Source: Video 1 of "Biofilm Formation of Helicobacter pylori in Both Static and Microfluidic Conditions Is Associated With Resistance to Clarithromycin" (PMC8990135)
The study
The authors compare biofilm formation by clinical H. pylori strains with different antibiotic resistance profiles, in static culture and in microcapillaries of a Bioflux 1000 microfluidic system.

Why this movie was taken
It belongs to the validation of the flow method, in which two set-ups were tried. In this one, bacteria of one strain (given as M172) in BHI broth + 2% fetal calf serum were introduced into a microcapillary and left 1 h to adhere. Fresh medium without bacteria was then passed from inlet to outlet at 0.1 dyne/cm2, at 37°C in microaerophilic conditions; the stated run is 24 h. The view is a single greyscale panel, apparently transmitted light, with no fluorescent marker mentioned. No clock or scale bar is visible in the frames supplied; the frame interval and exact time span of the movie are not stated.

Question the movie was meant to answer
What happens over time to pre-adhered cells and microaggregates in a microcapillary under flowing bacteria-free medium?

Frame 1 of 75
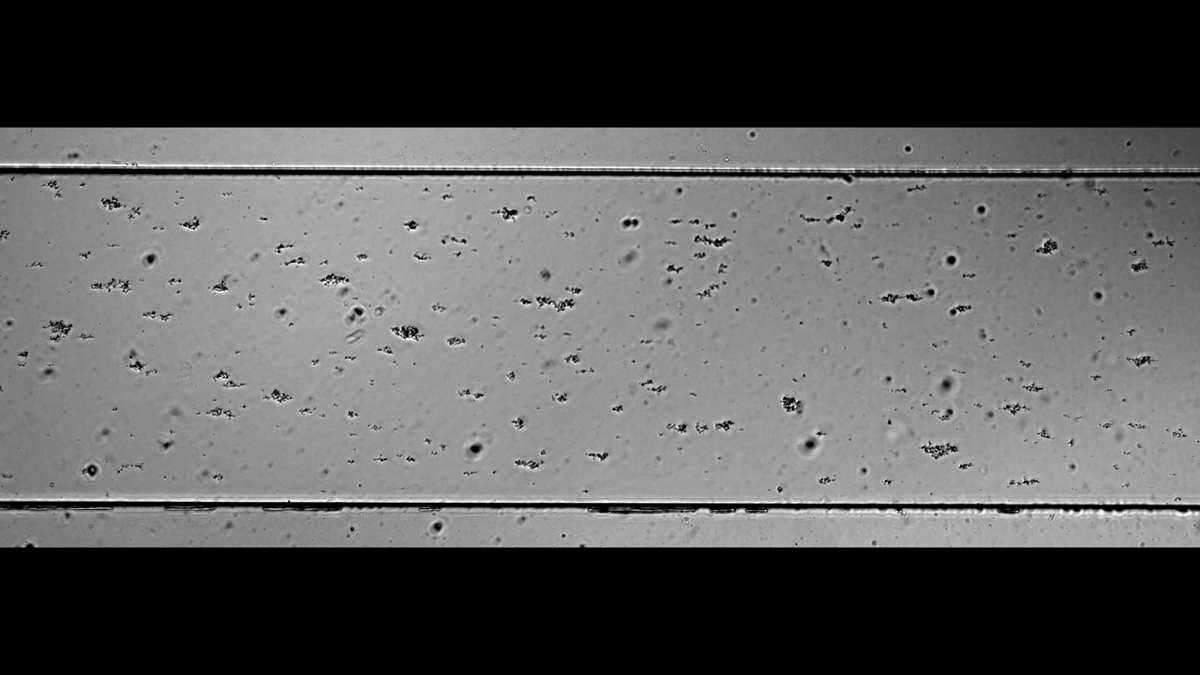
Helicobacter pylori, a curved, flagellated bacterium of the human stomach, has settled on the wall of a microcapillary as scattered microaggregates, the possible seeds of a biofilm. In other work, proteins do most of the binding: aggregation needs the outer-membrane proteins AlpA and AlpB (PMC13393416), and proteinase K, but not DNase, disperses preformed biofilm (PMC6212823), so the extracellular DNA in the matrix seems to add less strength. There is no gastric epithelium here, so attachment must rely on general surface contact and cell-to-cell cohesion rather than host receptors.

Bacteria-free medium supplies nutrients and imposes a weak drag, so with no newcomers from the inlet, clusters can change only by growth, rearrangement, detachment or recapture of cells already present. Doubling times of 7-14 h have been measured in a defined medium (PMC3368855), so two or three divisions could fit in 24 h.

At the start, colonization is sparse: most of the surface is bare between single cells, short chains and compact clumps of up to a few dozen cells. Many clumps are drawn out along the channel axis, probably because flow during loading or perfusion aligned them; the frame cannot say which. The clumping probably reflects aggregation before or during adhesion, since one hour is too short for much division. Round blurred bodies lie outside the focal plane; similar ones also occur beyond the channel walls, so some are probably debris in the device rather than bacteria. Viability and matrix cannot be judged without labels.

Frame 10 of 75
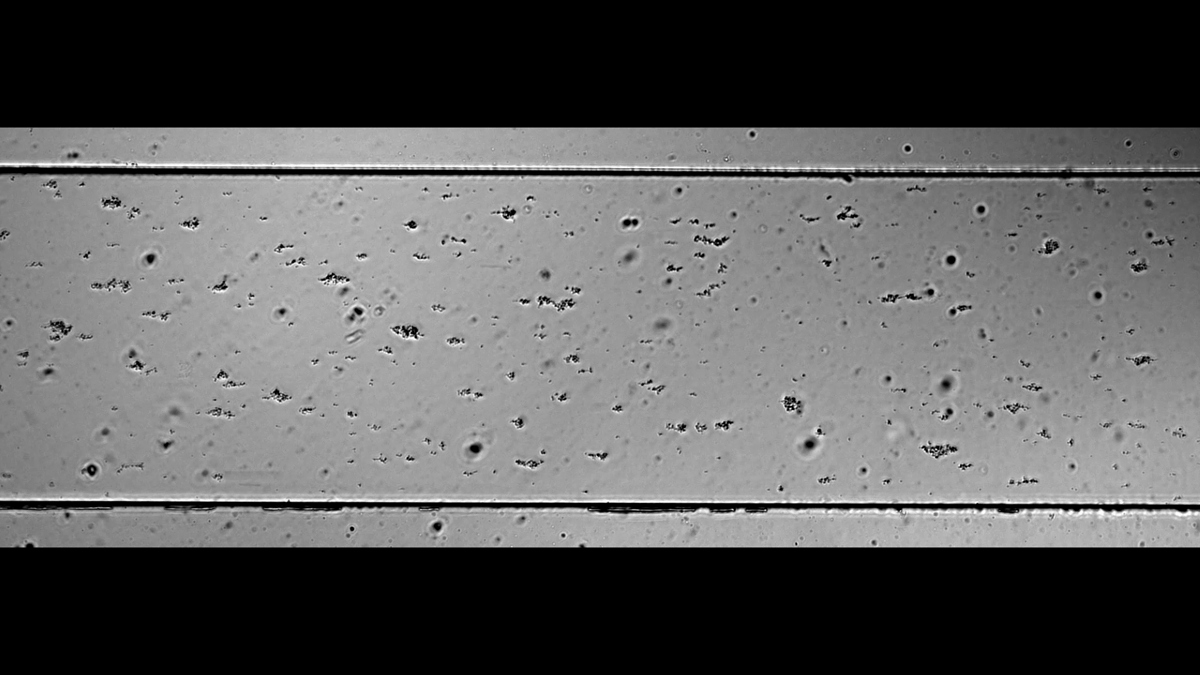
The attached *H. pylori* mostly hold their ground: nearly every clump keeps its position and outline, so adhesion withstands the drag so far, and no clear growth is visible. Each image is shown for three frames, so the 75 frames hold 25 exposures; one per hour would fit the stated 24 h and puts this point at about 3 h, less than one typical doubling, so little added mass is expected.

The main change is a local rearrangement. Near the upper wall, a short string of cells linking two parts of one microaggregate is still there in frame 4 and gone in frame 7, when the larger part gains a new arm on its opposite side, along the channel axis. The aggregate as a whole loses only about 6% of its area, so most of the string probably let go at one end, swung round its attached end and was held by its neighbours, as drag on a tethered chain would do; a few cells may have washed away. Toward the right, a few-cell chain also folds into a shorter group without clear loss. Some cells are thus held mainly by other cells rather than by the surface.

Faint streaks along the channel axis, in frames 4 and 10, are probably bacteria or small fragments carried by the medium during exposure. They could be detached cells from upstream, but no source is seen.

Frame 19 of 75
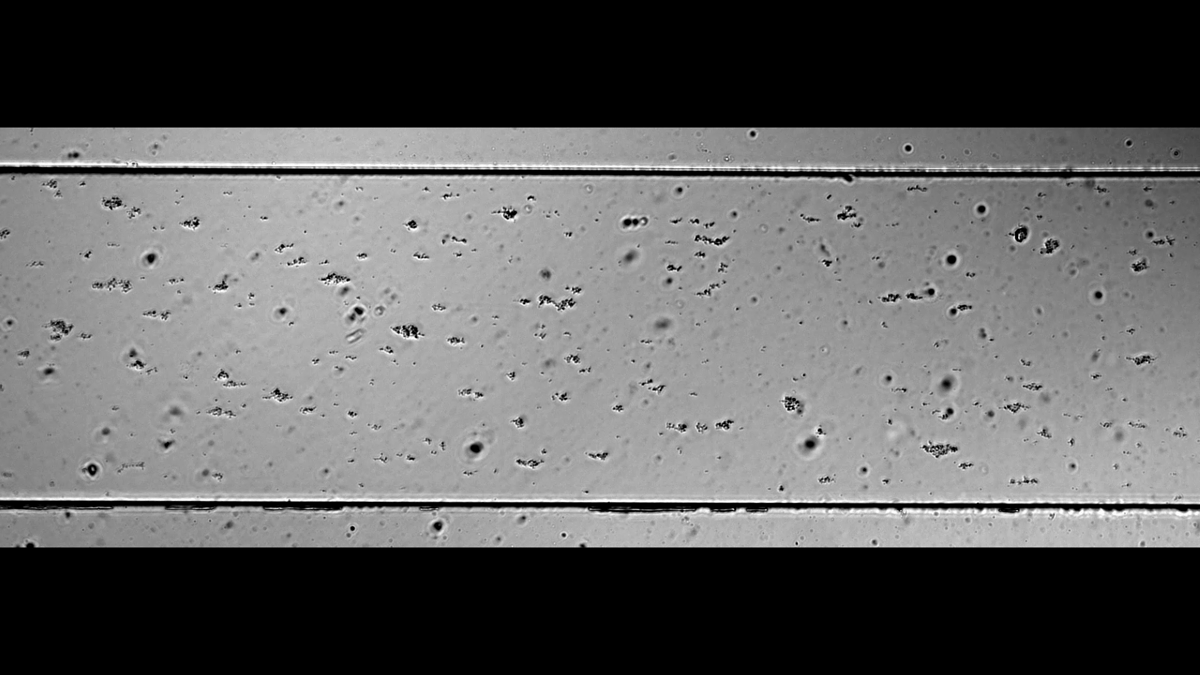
The attached *H. pylori* population stays almost static, but bodies carried by the medium begin to lodge in it. A large one appears only at the end of the interval, pressed against one end of a short resident chain and just beside a larger established clump in the upper right of the channel. Division could not build it that fast on bare surface, so it came with the flow. It may be an aggregate shed upstream, but it has a thick continuous dark rim and none of the single cells that can be made out in the residents, so debris or a bubble is also possible. Its contact with the chain suggests that resident cells, rather than the bare wall, stopped it.

Two smaller arrivals come earlier and stay: a ring-like body joins an out-of-focus pair near the upper wall at frame 13, and a dark dot about the size of a cell lodges on open surface between the left-hand clumps at frame 16. Neither can be identified as *H. pylori*.

The other clumps keep their positions and outlines, without clear enlargement. At one exposure per hour, about 6 h have passed, so the cells may be in lag or dividing slowly; shed daughters could also hide growth.

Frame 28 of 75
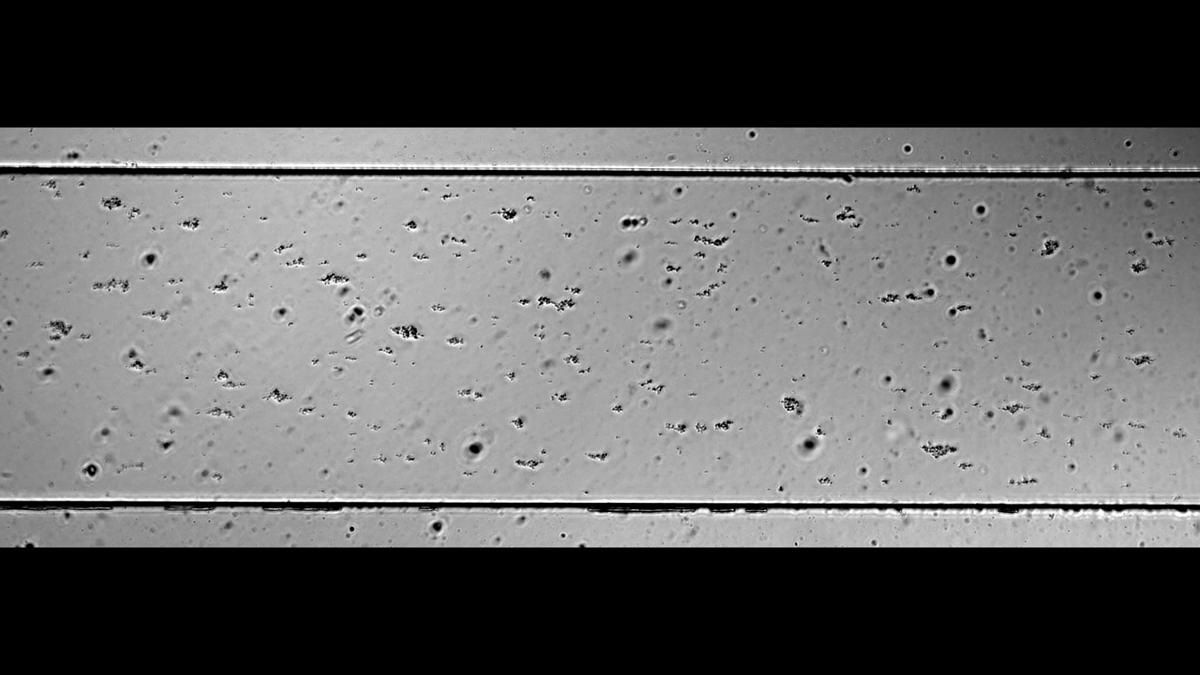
The large body that lodged among the *H. pylori* fails to establish itself, while the resident cells it touched stay. It holds its place beside the short chain and the larger clump through frame 24 and is gone by frame 25, so at one exposure per hour it stayed for between one and three hours. The chain remains at the same site, a little shorter and bent, and a few cells at the edge of the larger clump shift, but that clump gains no lasting mass. The visitor therefore did not merge and was probably carried downstream, though its departure was not caught. A bulky body with few surface contacts would feel more drag than cells already bound during the static hour, which probably explains why the residents resist the same flow.

The other microaggregates keep their positions, again without enlargement, but they begin to look paler: by the end of the interval the clumps are typically about 12% less dark against the background than in the first hours. Cells losing dense contents or becoming rounder would do this, and so could a slow focus change. About 9 h have passed, enough for roughly one doubling at typical rates, so net accumulation is weak: growth may be delayed or slow, or daughters may be leaving with the medium.

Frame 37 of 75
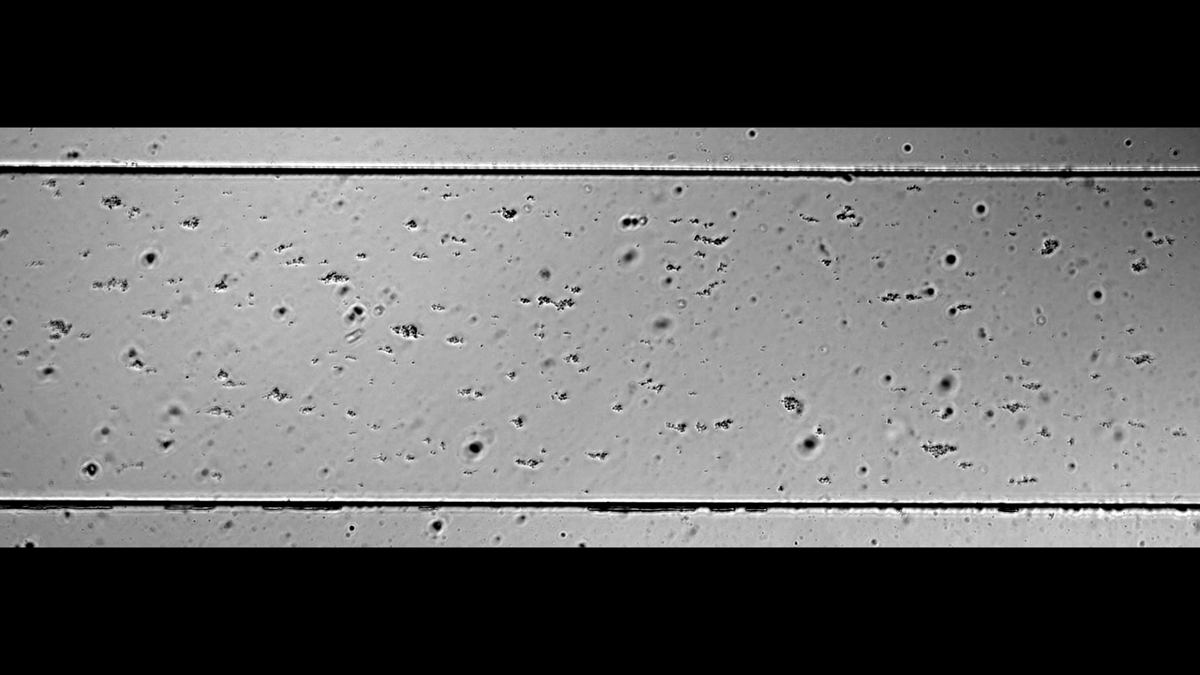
The attached *H. pylori* population neither expands nor disperses: the microaggregates keep their positions, and the area of the clumps does not increase. The site left by the transient body gains no new occupant, and the chain and clump beside it are still in place. Adhesion and cohesion therefore continue to withstand the drag, but persistence alone does not show that the cells are active, since dormant or dead cells can also stay bound.

Two small changes appear only at the end of the interval. A small ring-like body lodges next to a faint out-of-focus one in the right part of the channel; it cannot be identified as bacterial. In a clump to the right of midstream, one part shifts slightly against its neighbours, so the cells are held but not locked together. A faint streak briefly visible near the upper left clump is probably another body carried in the medium, so passing material is rare but not absent.

At one exposure per hour, 12 h have passed, and unrestrained growth at typical doubling times should by now have enlarged the clumps. The lack of enlargement makes slow or arrested growth more likely, though steady loss of daughters could still balance division.

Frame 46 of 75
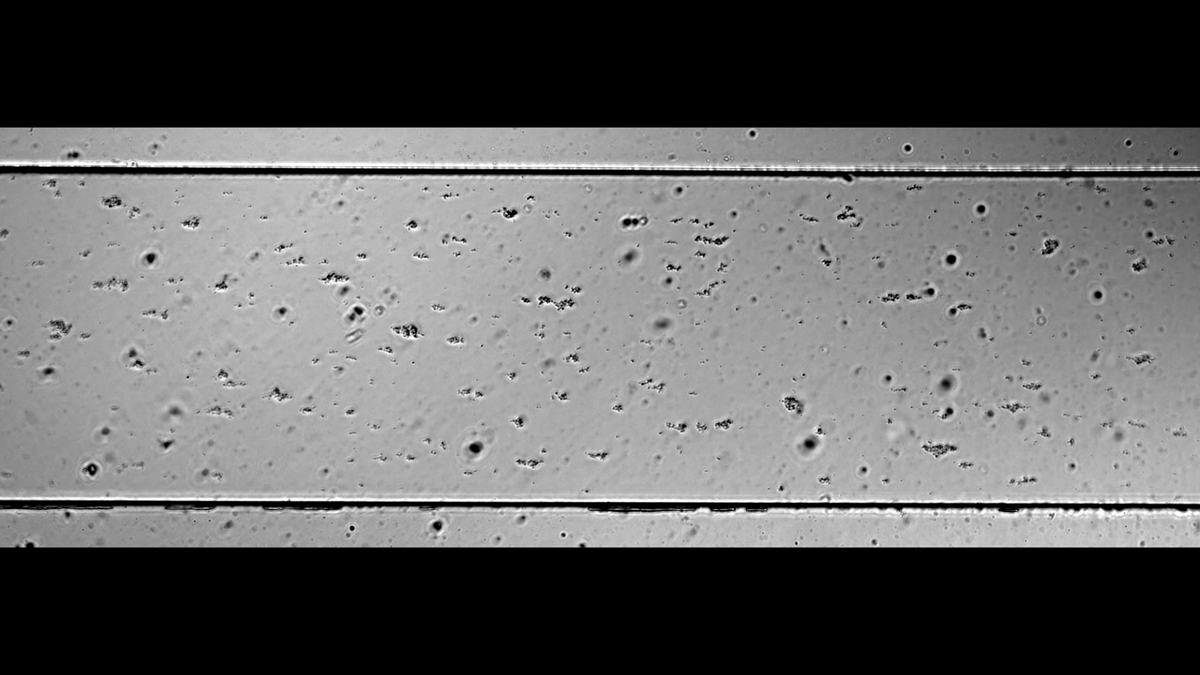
The *H. pylori* microaggregates hardly change: clumps, short chains and even isolated cells stay attached in the same places, with no growth, spreading or new capture. The one clear movement is in the left half of midstream, where a compact few-cell body turns to a new orientation at frame 40 without leaving its site, so at least one group is tethered rather than fixed flat. Cells along the margins of the other clumps keep their arrangement. This weakens the earlier idea that division is balanced by loss of daughters, since such turnover should keep reshaping those edges, though occasional single-cell losses could be missed.

The clumps stay slightly paler than in the first hours, by about 15%. At one exposure per hour, 15 h have passed, making a simple lag harder to sustain. The cells are probably dividing very little. Continuous perfusion might contribute by washing away secreted matrix components or signals before they accumulate, but this movie cannot test that. In other work, *H. pylori* in three-day low-serum cultures was about 80% coccoid (PMC6212823), and coccoid cells can remain alive without being culturable (PMC4879699); cell shape is not resolved well enough here to judge.

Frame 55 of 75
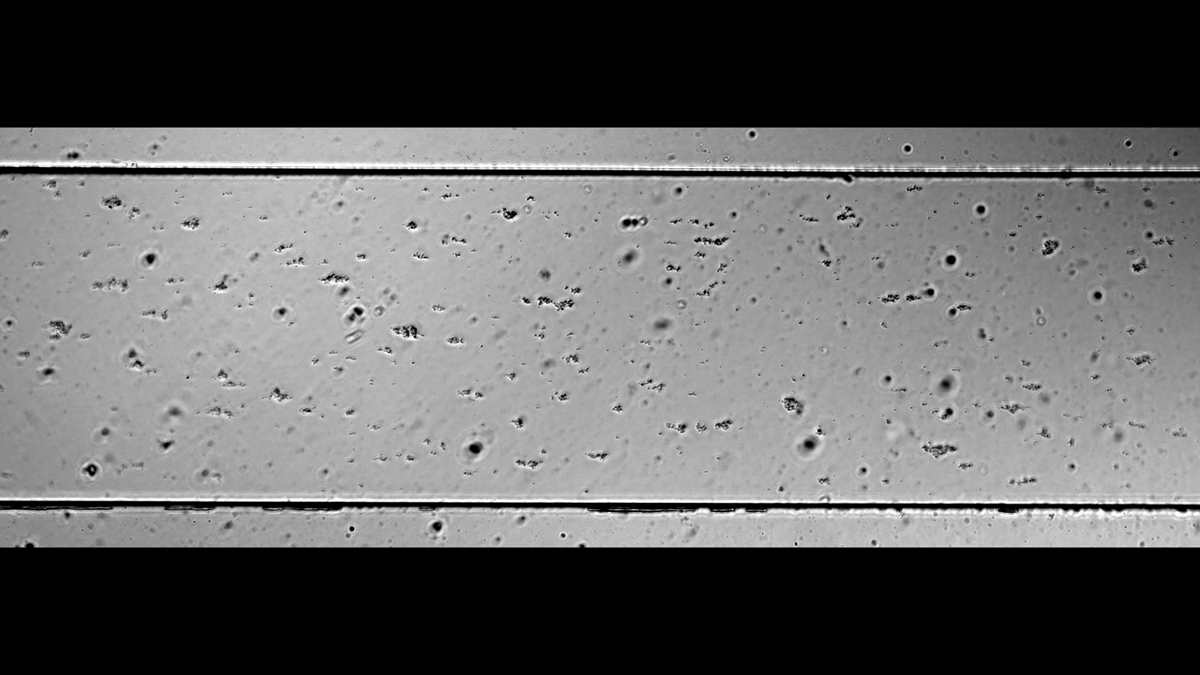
The *H. pylori* microaggregates again neither grow, shed visible cells nor catch new ones, and the few-cell groups between the upper-left clumps stay separate. What does change is their appearance: the clumps keep paling, to about 20% less dark than in the first hours, and single cells within them are harder to tell apart. A cell-sized dot that lodged earlier between the left-hand clumps stays dark and crisp throughout, so loss of focus alone does not easily explain this. The cells may be losing dense contents, rounding up or dying in place, but without a marker these cannot be told apart.

The cells also do not redistribute over the surface, and neighbouring clumps a few cell lengths apart neither bridge nor merge. This fits a species known as a flagellar swimmer rather than a surface crawler. Once stuck, these cells can probably build a biofilm only by dividing in place or by capturing cells from the medium, and neither is evident here.

At one exposure per hour, 18 h have passed, so the population looks held at the adhesion stage rather than maturing.

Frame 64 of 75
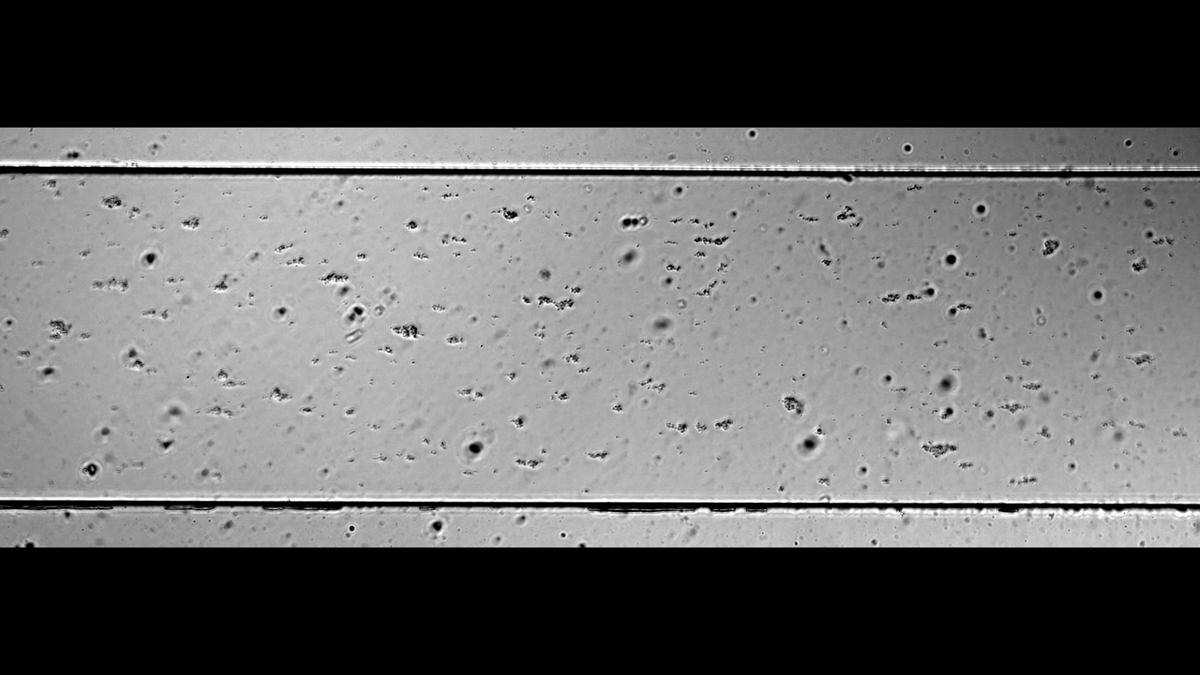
The *H. pylori* population stays arrested: microaggregates, short chains and isolated cells keep their places, with no visible growth, detachment or lasting capture. The clumps do not break up, so there is no sign of active dispersal, but they remain about a fifth less dark than at the start. Abrupt, widespread lysis is not seen; slow loss of cell contents is possible, and dead cells can stay intact and bound.

Clumps near the side walls, where shear in a rectangular channel is expected to be lower, fare no better than those in midstream: in both places they cover about a tenth less area than in the first hours. Dense clumps, whose inner cells should be partly sheltered from flow, have not outgrown the sparse groups either. Removal by drag is therefore probably not the main limit; a shared restraint such as poor growth in these conditions or a low density of live cells fits better, though neither is measured here. At one exposure per hour, 21 h have passed, leaving little time for this group of adhered cells to build a biofilm within the run.

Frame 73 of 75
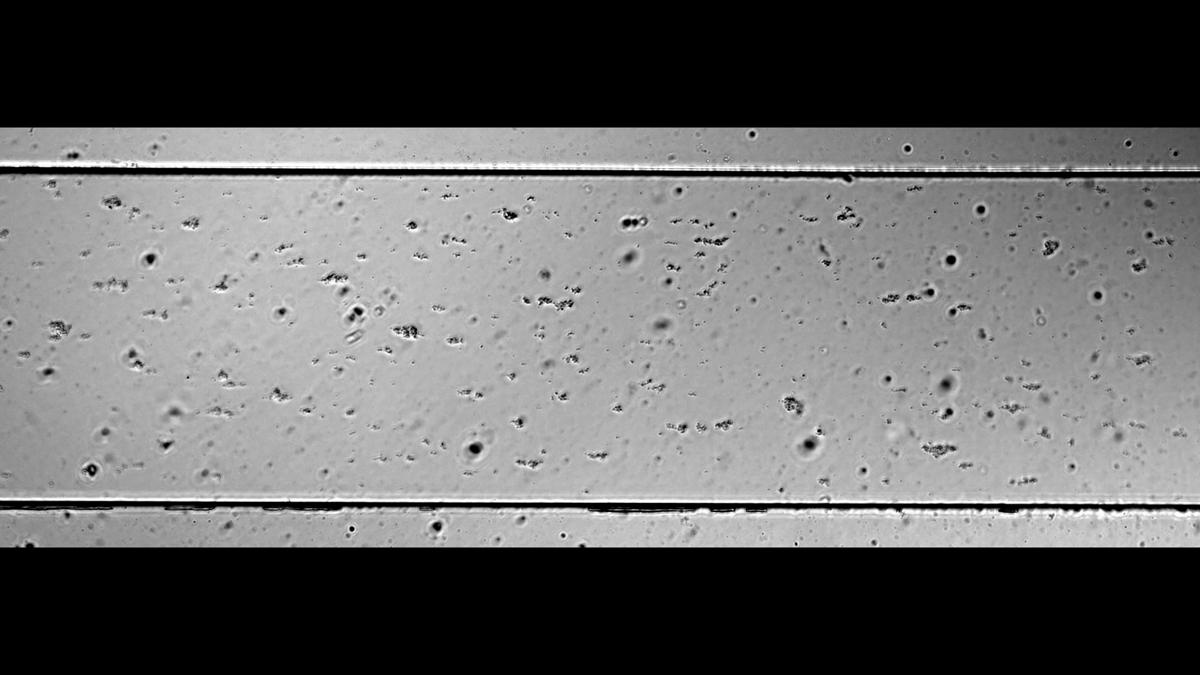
The *H. pylori* microaggregates end the run in the same places, without growth, but with one clear loss. In a few-cell group in the upper right, one end cell is present at frame 64 and gone at frame 67, leaving its neighbours behind. It probably washed away or lysed; the group had already folded up early in the run, so its cells may have been loosely held. Elsewhere the few-cell groups among the upper-left clumps stay separate.

At one exposure per hour, this is 24 h, so these cells kept their hold on the surface but did not turn attachment into biofilm. Adhesion and accumulation are thus uncoupled here: bonds formed during the static hour withstand the drag, while the only large late arrival was lost and the few small bodies that stayed added almost nothing. The clumps cover about a tenth less area than in the first hours and are nearly a quarter less dark, so division on the wall adds no detectable mass. Biofilm formation in this channel may therefore need a continuing supply of cells, but this movie alone cannot test that.

The paling favours declining or changed cells over a stable, healthy population, but focus contributes an unknown part, and whether the cells are viable but non-dividing, coccoid or dead remains open.

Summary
*Helicobacter pylori* cells and microaggregates that adhered before flow began act as a nearly closed founder population: the medium brings nutrients and drag but no new cells, so clusters can grow only by division or by recapturing shed cells. The movie holds 25 different exposures, each shown three times, which fits one per hour over the stated 24 h. The main movements come early. Between frames 4 and 7 (1-2 h), a string of cells near the upper wall lets go at one end and apparently swings onto its own clump, with little loss. At frame 19 (6 h), a large body carried by the flow lodges against a resident chain; it is gone by frame 25 (8 h), and the chain stays. A few small, unidentified bodies lodge for good at frames 13, 16 and 37. From then on the clumps keep their places, apart from one cell lost from a small group at frame 67. They never enlarge: by the end, clumps cover about 10% less area than in the first hours and are typically about 23% less dark. Bonds to the surface and between cells therefore withstand 0.1 dyne/cm2, while division adds no detectable mass. Viability, matrix and cell shape cannot be judged.

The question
Under flowing bacteria-free medium, most pre-adhered cells and microaggregates persist but do not grow, spread or merge into a biofilm. Frames 1 and 73 show this best: the same sparse clumps occupy the same sites, with bare surface between them. Frames 4 and 7 show early remodelling, and frames 19 and 25 show that a large arrival did not stay. The movie answers clearly what happens to visible biomass in this field, but only partly why. It cannot separate dormancy, death and very slow division, and thin matrix or vertical growth could be missed. Alone, with one field, it also cannot show that missing incoming bacteria cause the failure. A companion movie of the same study (Video 2, uncaptioned) starts about as sparse and fills to about 19% dark coverage within its first 13 exposures, so this kind of channel can be colonized; it is probably the set-up with bacteria in the flow, the kind used in later work with this system (PMC11513322).

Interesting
First, residents hold while the large late arrival leaves, even though it pressed on a chain of only a few cells. Adhesion may strengthen during static contact, or the visitor may simply have had few contacts with the surface; it may also not have been bacterial, since no cells are resolved in it. Confidence is moderate for the contrast and low for the cause, with one event. Varying the static time and stepping up shear until cells detach would test this.

Second, the clumps pale steadily from about frame 28 onward, in about four of every five clumps and more strongly toward the left end of the field. Cells may be losing dense contents, becoming coccoid or dying in place. A small dot among the left-hand clumps stays crisp, which argues against defocus alone, but debris outside the channel grows darker and the effect is uneven across the field, so a shift or tilt of the focal plane contributes an unknown part. Confidence is low to moderate. Focal stacks with live/dead staining, plus regrowth of recovered cells, would distinguish these.

Third, the swinging string and the late single-cell loss, both beside otherwise stable cells, suggest that cells within one aggregate differ in anchorage, with some held mainly by neighbours. Confidence is moderate for the string, because the arm that appears roughly replaces what left, though the swing fell between exposures. Faster imaging, proteinase K and mutants lacking AlpA or AlpB, which *H. pylori* needs to aggregate (PMC13393416), could show which bonds fail; DNase had little effect on aggregation or on preformed biofilm in other work (PMC13393416, PMC6212823).

